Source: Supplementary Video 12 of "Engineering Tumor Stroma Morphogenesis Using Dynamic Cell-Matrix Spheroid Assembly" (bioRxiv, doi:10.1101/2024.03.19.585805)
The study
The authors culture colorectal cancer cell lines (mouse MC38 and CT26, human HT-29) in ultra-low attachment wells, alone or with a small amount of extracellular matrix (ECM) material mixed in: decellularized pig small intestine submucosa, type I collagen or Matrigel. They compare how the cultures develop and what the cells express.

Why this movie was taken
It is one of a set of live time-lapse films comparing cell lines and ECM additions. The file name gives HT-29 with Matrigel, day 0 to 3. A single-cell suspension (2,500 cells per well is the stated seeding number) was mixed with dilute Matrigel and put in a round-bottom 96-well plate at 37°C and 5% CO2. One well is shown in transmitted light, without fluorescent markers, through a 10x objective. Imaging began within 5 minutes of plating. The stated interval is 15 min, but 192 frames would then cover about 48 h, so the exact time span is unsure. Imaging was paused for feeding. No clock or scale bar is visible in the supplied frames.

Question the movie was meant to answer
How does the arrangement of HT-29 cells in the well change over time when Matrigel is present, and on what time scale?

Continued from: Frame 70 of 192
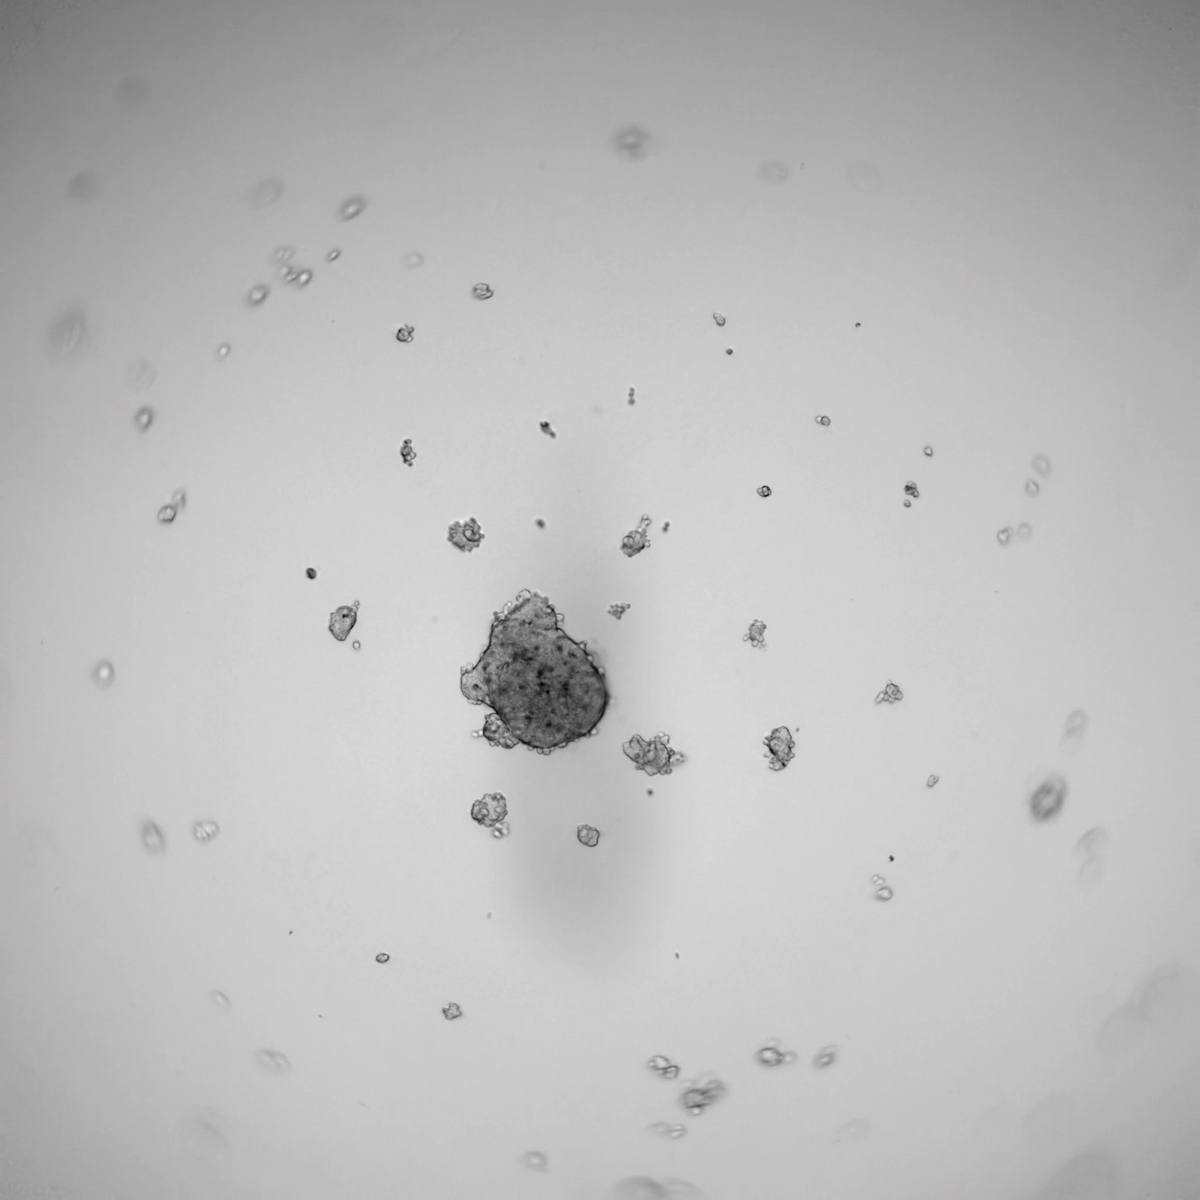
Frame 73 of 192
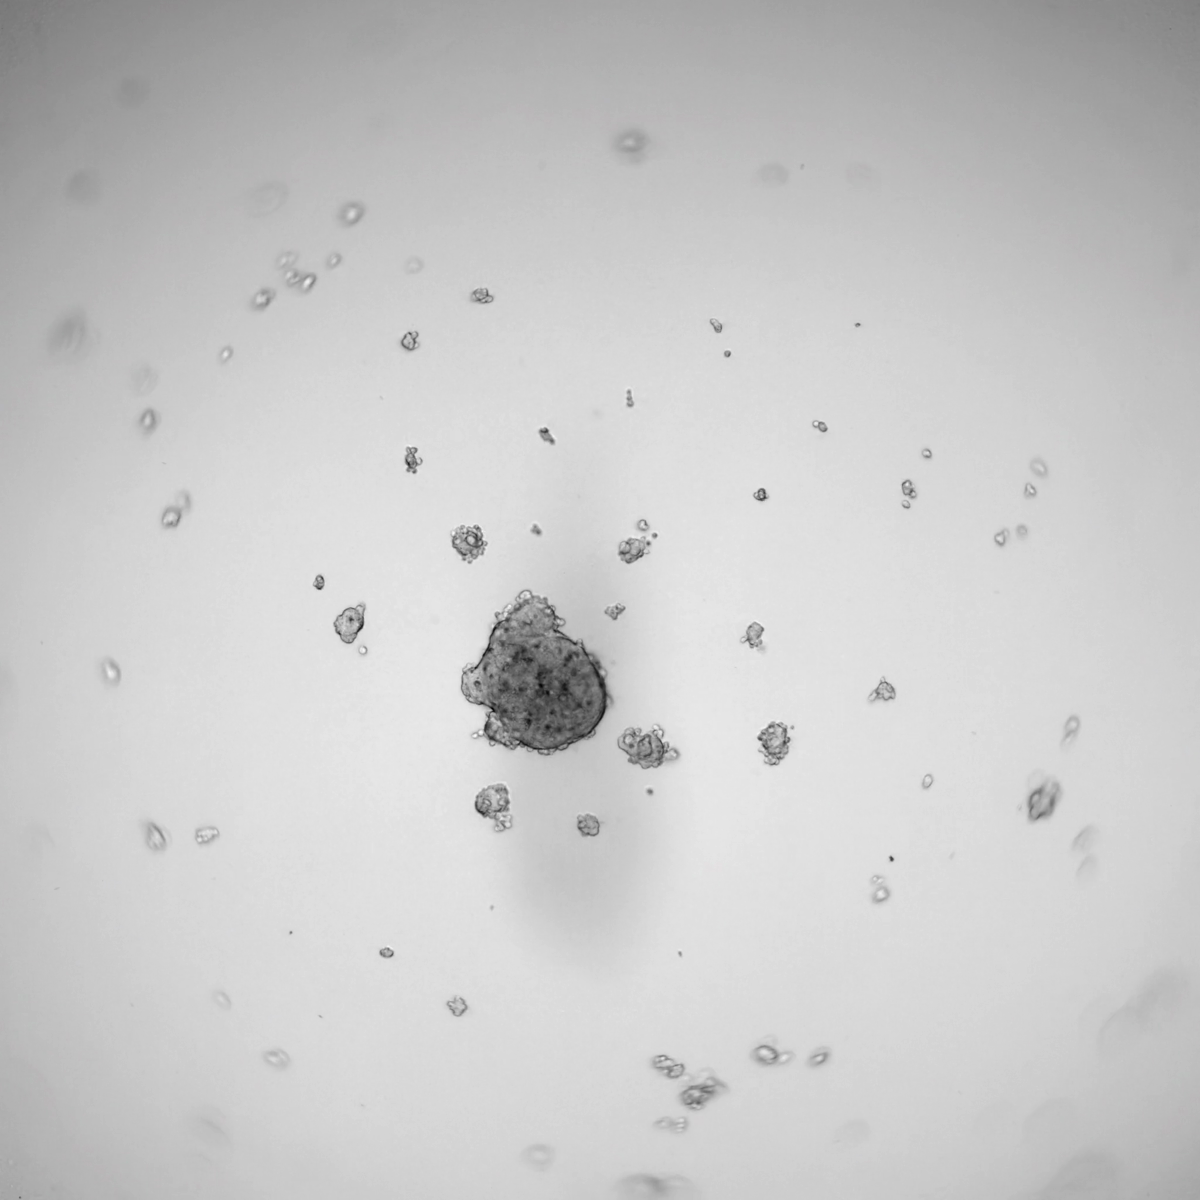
The HT-29 spheroid is starting to bond its newest arrival. Over nominally 45 minutes, the merged clump on its lower flank changes from a distinct lobe into a lower, broader bump, and the dark line between the tissues weakens. Its cells are probably widening cadherin contacts and spreading along the spheroid, although a change in tilt or depth could also soften the seam. The main body barely changes in footprint or pear shape, so local joining still outpaces remodelling of the whole tissue.

Beyond it, most clumps advance by no more than about a cell diameter, narrowing the gap to the nearest lobed aggregate without contact. One upper clump draws away from its short tail and leaves at least one round cell behind, by about the second interval. That cell was probably held more weakly than its neighbours, so even late on, some contacts fail as the clumps consolidate.

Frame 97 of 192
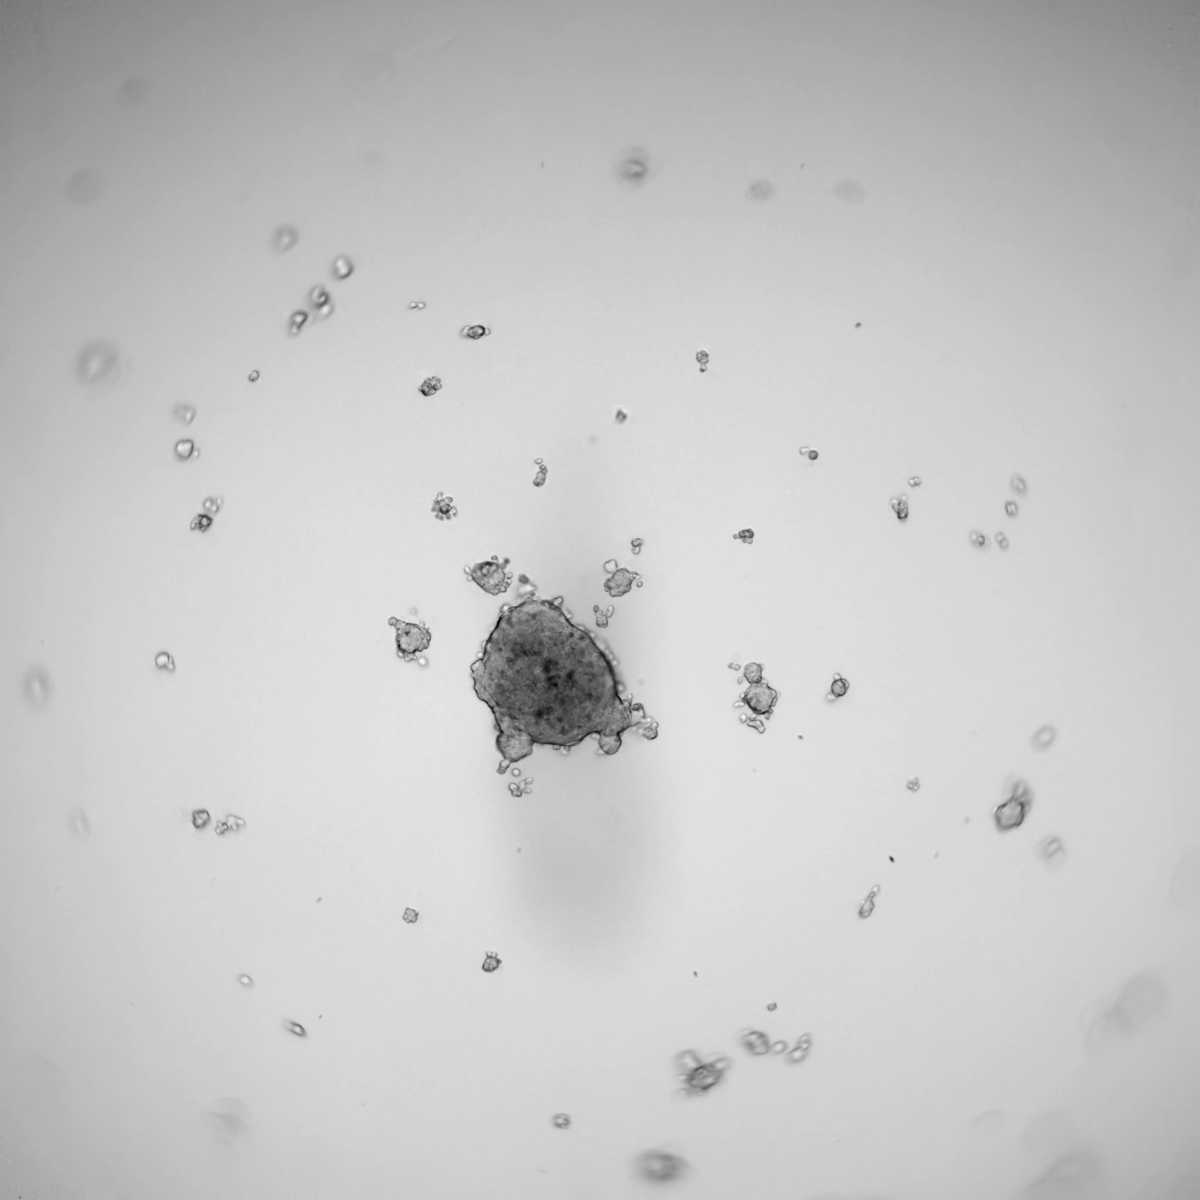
The HT-29 spheroid is reshaping as one tissue while still capturing clumps. Over nominally six hours, the old upper shoulder broadens into a smoother dome and the side bumps flatten. Cells probably keep trading exposed edge for cadherin-bonded contact under cortical tension, so whole-tissue remodelling is now visible, though slow.

The lobed aggregate closes its gap in roughly the first two hours, spreads against the lower flank, and has largely blended into a corner by the end, with round cells left outside. Two smaller clumps reach the lower edge in the second half and remain distinct knobs. With these additions the footprint grows by about a fifth; capture plausibly explains most of this, but division or a change in depth may contribute.

Other clumps keep converging, and one pair beyond the spheroid meets late. Round cells still bead the margins of the spheroid and clumps. They may be weakly adherent, dividing or dying; transmitted light cannot tell which.

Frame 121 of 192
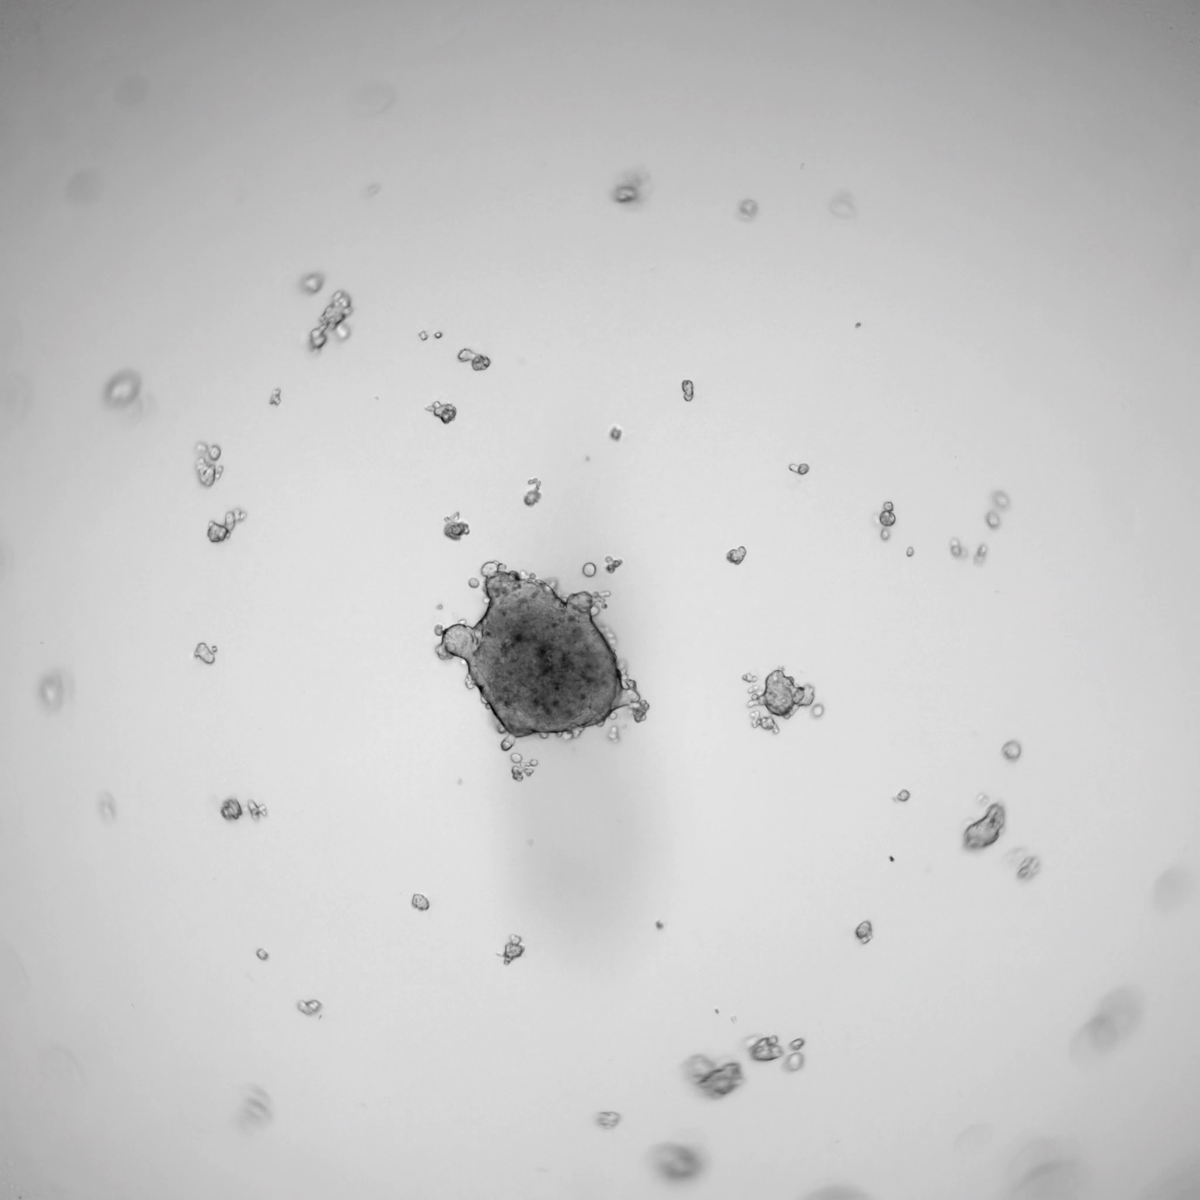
The HT-29 spheroid keeps growing by capture, and its older additions become part of one tissue as new ones attach. Over nominally six hours, the knobs on its lower edge flatten, mostly in the first half, leaving a smoother margin with one narrow projection. Their cells have probably widened cadherin contacts and rearranged under cortical tension.

Three clumps then renew the lobed outline: one joins the top after about two hours, another the upper shoulder about midway, and a third the flank late. The last still has a narrow neck, so bonding there has only begun. Asynchronous arrivals thus keep the tissue irregular even while it remodels.

Away from the spheroid, a lobed aggregate rounds and then meets a smaller clump, while a two-lobed one becomes a smoother, bent body, so consolidation is local too. One clear, round cell stays outside as its neighbouring clump joins; weak adhesion or swelling before death could explain it.

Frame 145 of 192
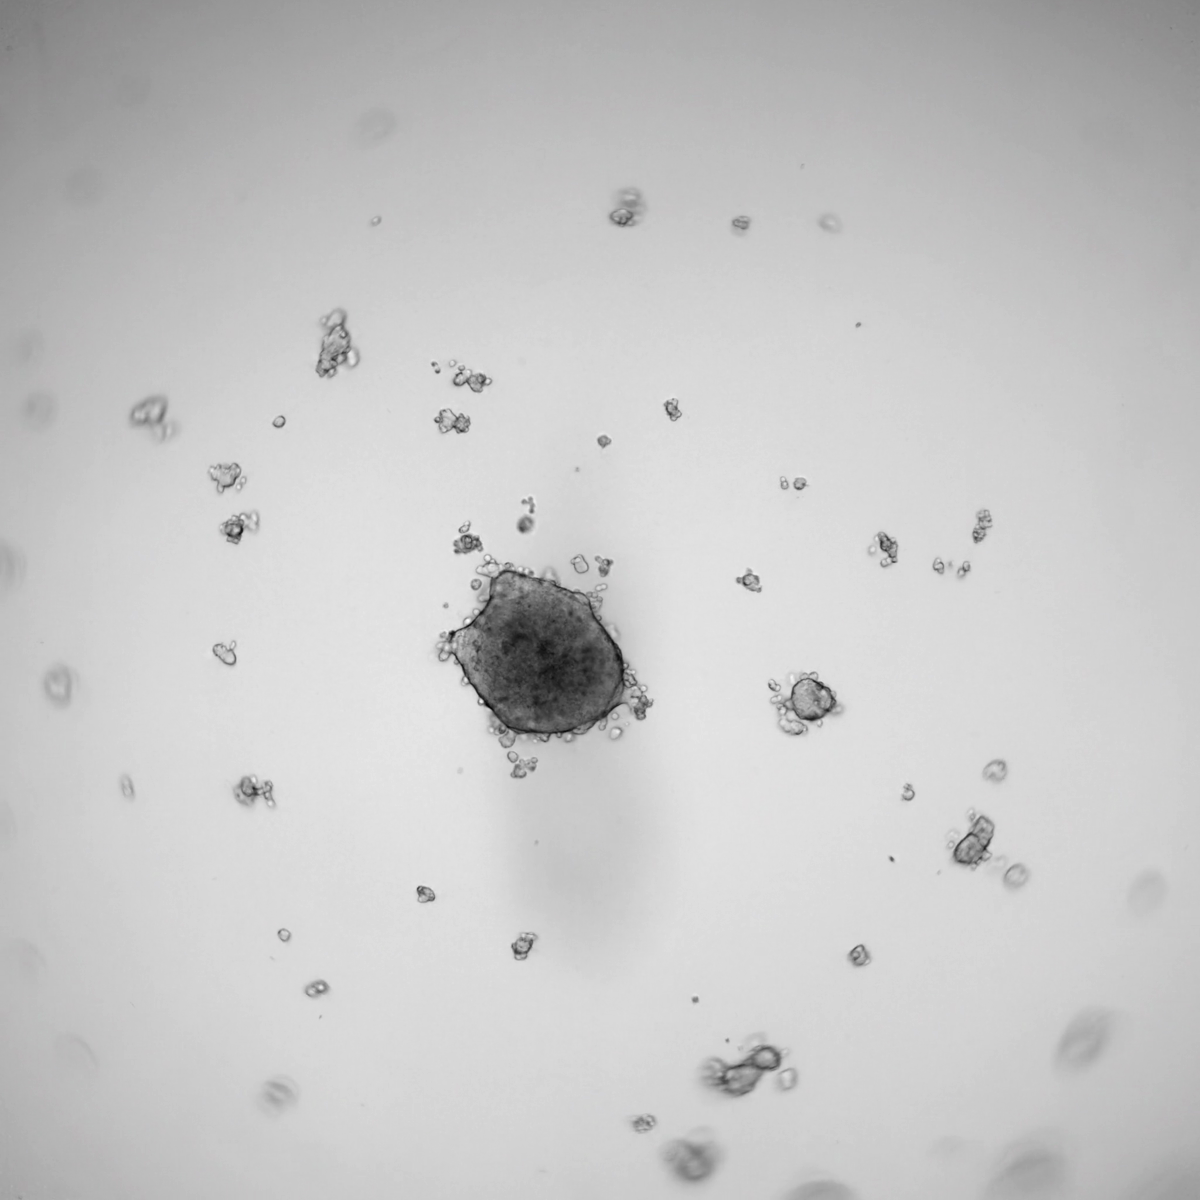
The HT-29 spheroid is now consolidating without capturing any further large clump, so remodelling catches up with arrival. Over nominally six hours its footprint grows by only 5 to 10%, but its body becomes visibly more opaque, passing about an eighth less light than before. The tissue is therefore probably thickening or packing more cells, through division or rounding up in depth. The late-attached flank clump loses its narrow neck within about two hours, broadens into a corner and then blends in slowly; the top and shoulder knobs flatten too. The cells are probably widening cadherin contacts quickly at first, then rearranging more slowly under cortical tension. Round cells stay outside each absorbed piece, suggesting that weakly adherent or dying cells are excluded.

The satellite beside the spheroid takes in its side lobe and becomes nearly spherical, while one farther out meets its neighbour and forms a dumbbell. That nearby satellite also moves steadily away from the spheroid, by about two cell diameters, although most other clumps still move inward. The spheroid is thus not simply attracting its neighbours. Sliding on an uneven bowl or medium flow fits better than matrix-mediated pull toward it.

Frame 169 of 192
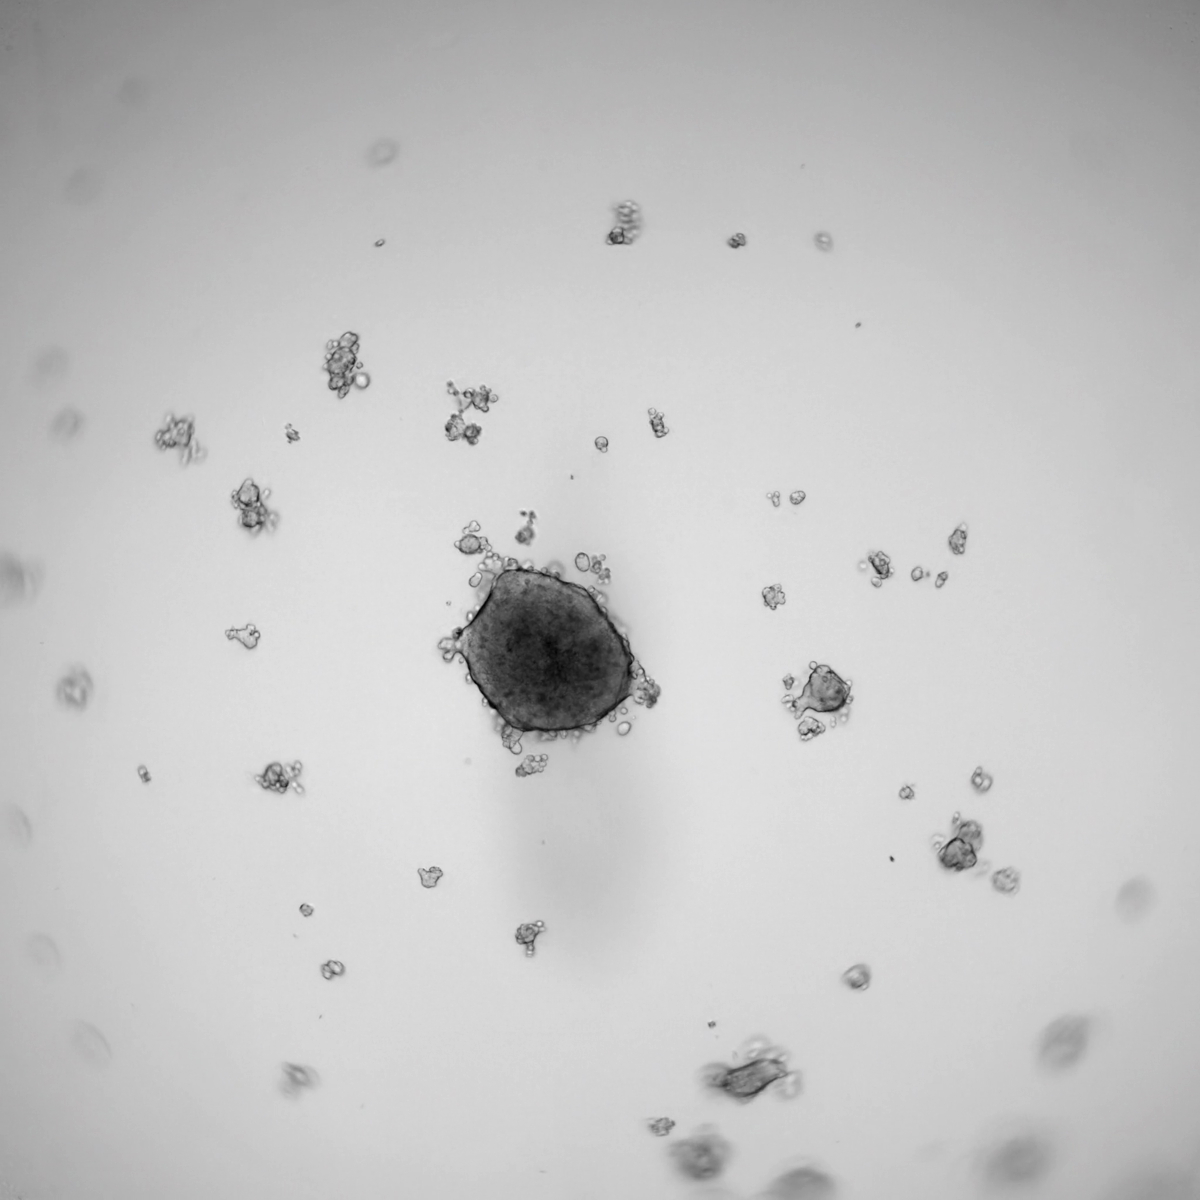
The HT-29 spheroid is rounding slowly and becoming denser to light. Over nominally six hours its footprint grows by less than a tenth, while the body passes about a fifth less light, continuing the earlier darkening. No large clump joins, so division, thickening or tighter packing probably supplies this change. Its corners soften, especially at the top, but round cells and small groups still bead its margin. Cortical tension and slow cell rearrangement probably drive the smoothing, against the resistance of compact tissue.

Fusion continues better among the satellites. Two clumps beyond the left flank close their gap and touch in the last hour or so, still as separate lobes, while the outlying dumbbell loses its waist and becomes one elongated body.

The satellite beside the spheroid stops being spherical by about midway, drawing out a tapered side toward adjacent small cells. Adhesion pulling on them may explain this. It drifts farther outward, as does a smaller clump nearby, while others move inward, again favouring slope or flow over attraction to the spheroid. One isolated round body turns into a lumpy group of small pieces late on; blebbing, division or apoptotic fragmentation could explain it.

